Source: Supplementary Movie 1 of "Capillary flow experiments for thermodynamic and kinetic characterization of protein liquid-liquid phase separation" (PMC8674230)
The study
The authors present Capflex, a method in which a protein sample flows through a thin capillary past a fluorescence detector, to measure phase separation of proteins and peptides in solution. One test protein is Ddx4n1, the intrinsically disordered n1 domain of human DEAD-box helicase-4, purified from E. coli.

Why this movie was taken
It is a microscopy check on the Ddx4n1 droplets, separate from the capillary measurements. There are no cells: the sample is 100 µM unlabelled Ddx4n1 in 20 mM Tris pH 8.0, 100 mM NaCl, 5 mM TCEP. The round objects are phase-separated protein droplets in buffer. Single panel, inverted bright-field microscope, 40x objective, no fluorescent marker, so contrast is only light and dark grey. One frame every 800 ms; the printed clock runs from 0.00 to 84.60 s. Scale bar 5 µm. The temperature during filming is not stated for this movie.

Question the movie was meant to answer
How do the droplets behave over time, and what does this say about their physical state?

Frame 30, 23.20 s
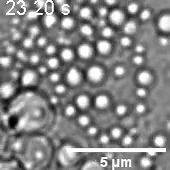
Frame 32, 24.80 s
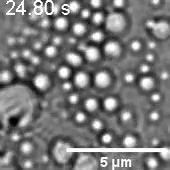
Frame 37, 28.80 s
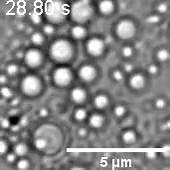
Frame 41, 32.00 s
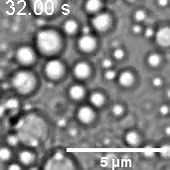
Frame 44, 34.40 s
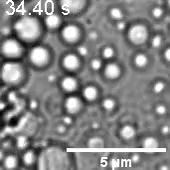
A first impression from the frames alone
Droplets labelled as under 1 µm show far too little Brownian motion. Between consecutive frames, neighbouring droplets of about 0.4 to 0.7 µm by the printed bar keep almost the same separation. One pair stays within roughly 0.1 µm from 23.20 to 24.80 s, and most droplets move only about 0.1 to 0.2 µm between 66.40 and 67.20 s. By Stokes-Einstein, a free 0.5 µm sphere in water has a diffusion coefficient near 0.9 µm²/s and should wander about 1 µm per axis in 0.8 s. Wall drag or crowding slows this several-fold, yet the deficit looks like tens of fold, and the droplets do drift, so they are not simply stuck. Either the scale is mislabelled and the droplets are really several µm or more, or the medium or contacts between droplets damp their motion strongly. Any size-normalised fusion speed depends on which is true. The notes did not consider this.

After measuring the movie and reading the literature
Droplet movie scale bar contradicts the paper's figure
The droplets in this one movie jiggle far less than their labelled size allows, and the movie's scale bar disagrees 2.8-fold with the bar that the same paper prints on four of the same frames, which probably explains much of the mismatch.

What cannot be settled here comes first. There is no calibration slide, bead control or metadata, so the pixel size cannot be proved, and adhesion to glass was not tested.

Small objects in water jiggle, more so when smaller. The first reader noticed that Ddx4n1 droplets labelled under 1 µm hardly jiggle. In the one Ddx4n1 movie this holds. Droplets that could be followed (2415 links from 3301 detections) move about 0.09 µm per axis in 0.8 s beyond the local flow, a 200-370-fold deficit against free diffusion in water, in all four size classes and in isolated droplets. The residual by itself proves little, because shuffled frames give nearly the same value. The real evidence is that 73% of droplets can be linked, against 17% for shuffled frames and for simulated free droplets, and that their changes of step are smaller. If every unlinked droplet is counted as a fast mover, the deficit is still at least about 30-fold. Neighbour separations are less constant than the reader said, typically changing by 0.13-0.21 µm over a few frames.

The reader offered a wrong scale or a strongly damping medium. The paper's Figure 1e, copied in the peer review file, comes from this movie: 4 of 4 panels are frames 30, 32, 33 and 34 rotated by 90°, with 58 of 59 droplet positions matching (measured on the peer-review copy). Its 3 µm bar makes a pixel 0.141 µm; the movie's bar makes it 0.0505 µm. For the same droplets the bars differ 2.8-fold, so one is wrong. That is seen.

That the movie's bar is the wrong one is inferred. Movie 2 agrees with its figure (28 of 30 landmarks, within 8%) and Movie 3 does by eye, all near 0.12-0.13 µm per pixel. Confocal droplets at this concentration have a median near 1.3 µm, closer to the figure bar (1.1 µm) than the movie bar (0.4 µm).

A 2.8-fold scale error accounts for about 22-fold of the deficit. Between 1-3-fold (by linking) and 10-25-fold (by residual motion) then remains. Ordinary drag near a coverslip, usually 2-4-fold, may or may not be enough. Movie 2 droplets also look too slow, in a viscous medium and below reliable measurement, so a wider calibration error or sticking is not excluded.

The authors' conclusion that droplets fuse is untouched. A size-normalised fusion speed from the movie bar would be off 2.8-fold if the figure bar is right. The passages read do not mention the conflict and one search found no correction. This is a labelling artefact, not new droplet biology.

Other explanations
1. Movie bar right, Fig. 1e bar wrong, strong damping by medium or contacts. For: none specific. Against: no PEG, isolated droplets equally slow, scales of the other movies, confocal sizes. About 0.1.
2. Droplets stuck to the glass. For: wetted discs; some may be pinned; adhesion untested. Against: most are carried along, median raw step 2.8-4.8 px. Sole cause 0.05, contributor 0.3.
3. Wall drag alone at the printed size. Against: 30x extra drag still gives less linking (64%) and larger residual (3.16 px) than the data (73%, 1.81 px); wall drag is usually 2-4x. <0.03.
4. Linking bias toward slow movers. For: 7 px gate, 27% unlinked, residual alone not discriminating (shuffled 1.99 px). Against: 17% linked in shuffled and free-Brownian controls. Could lower 200-370x to roughly 30-100x; sole cause <0.05.
5. Both bars too small, true pixel about 0.2-0.25 µm. For: simulated residuals match there with 3-5x drag; Movie 2 also looks slow. Against: needs a calibration error shared by all the bright-field data and sizes above the confocal ones. About 0.15 (overlaps with the best explanation).
6. Wrong clock. Panels labelled 0, 1, 2, 3 s are 0, 1.6, 2.4, 3.2 s on the movie clock; too small to matter. <0.02.

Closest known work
PMC8674230 (opened, source): the same frames with a different bar; motion not analysed in the passages read. This is where the contradiction lies.
PMC12262706 (opened; nearest other paper opened): Brownian motion of whole untethered FUS condensates on glass. Same topic; differs in protein and aim, and has no scale check. What is left as new is only the specific scale conflict in this paper's Movie 1.
Search text only, not opened: PMC13729231, a correction for scale bars made wrong by resizing panels, same kind of error; PMC8041175, survey of image-figure problems; PMC11894793, near-wall diffusion follows Faxén; PMC4352761, original Ddx4 droplets, not compared.
One search showed no correction of the source paper.

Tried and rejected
First detector missed obvious droplets, replaced. Displacement histograms were less clear than tracking. Brute-force figure match timed out, redone by pair voting. Power spectra as a scale test: similar cut-offs in Movies 1 and 2 lean towards similar pixel sizes, but compression and focus confound them; not relied on. Dirt spots were no use as a ruler. Movie 2 motion: almost all of its residual is persistent flow (covariance 1.04 px²) and second differences sit at the localisation floor, so its large deficit (82x by steps, about 1400x by second differences, before allowing for PEG viscosity) is not a firm number; taken at face value it would count against a scale error special to Movie 1 being the whole story. Remaining Fig. 5b panels and Movie 3/Fig. 5d landmark fits were not run; all 40 calls are used.

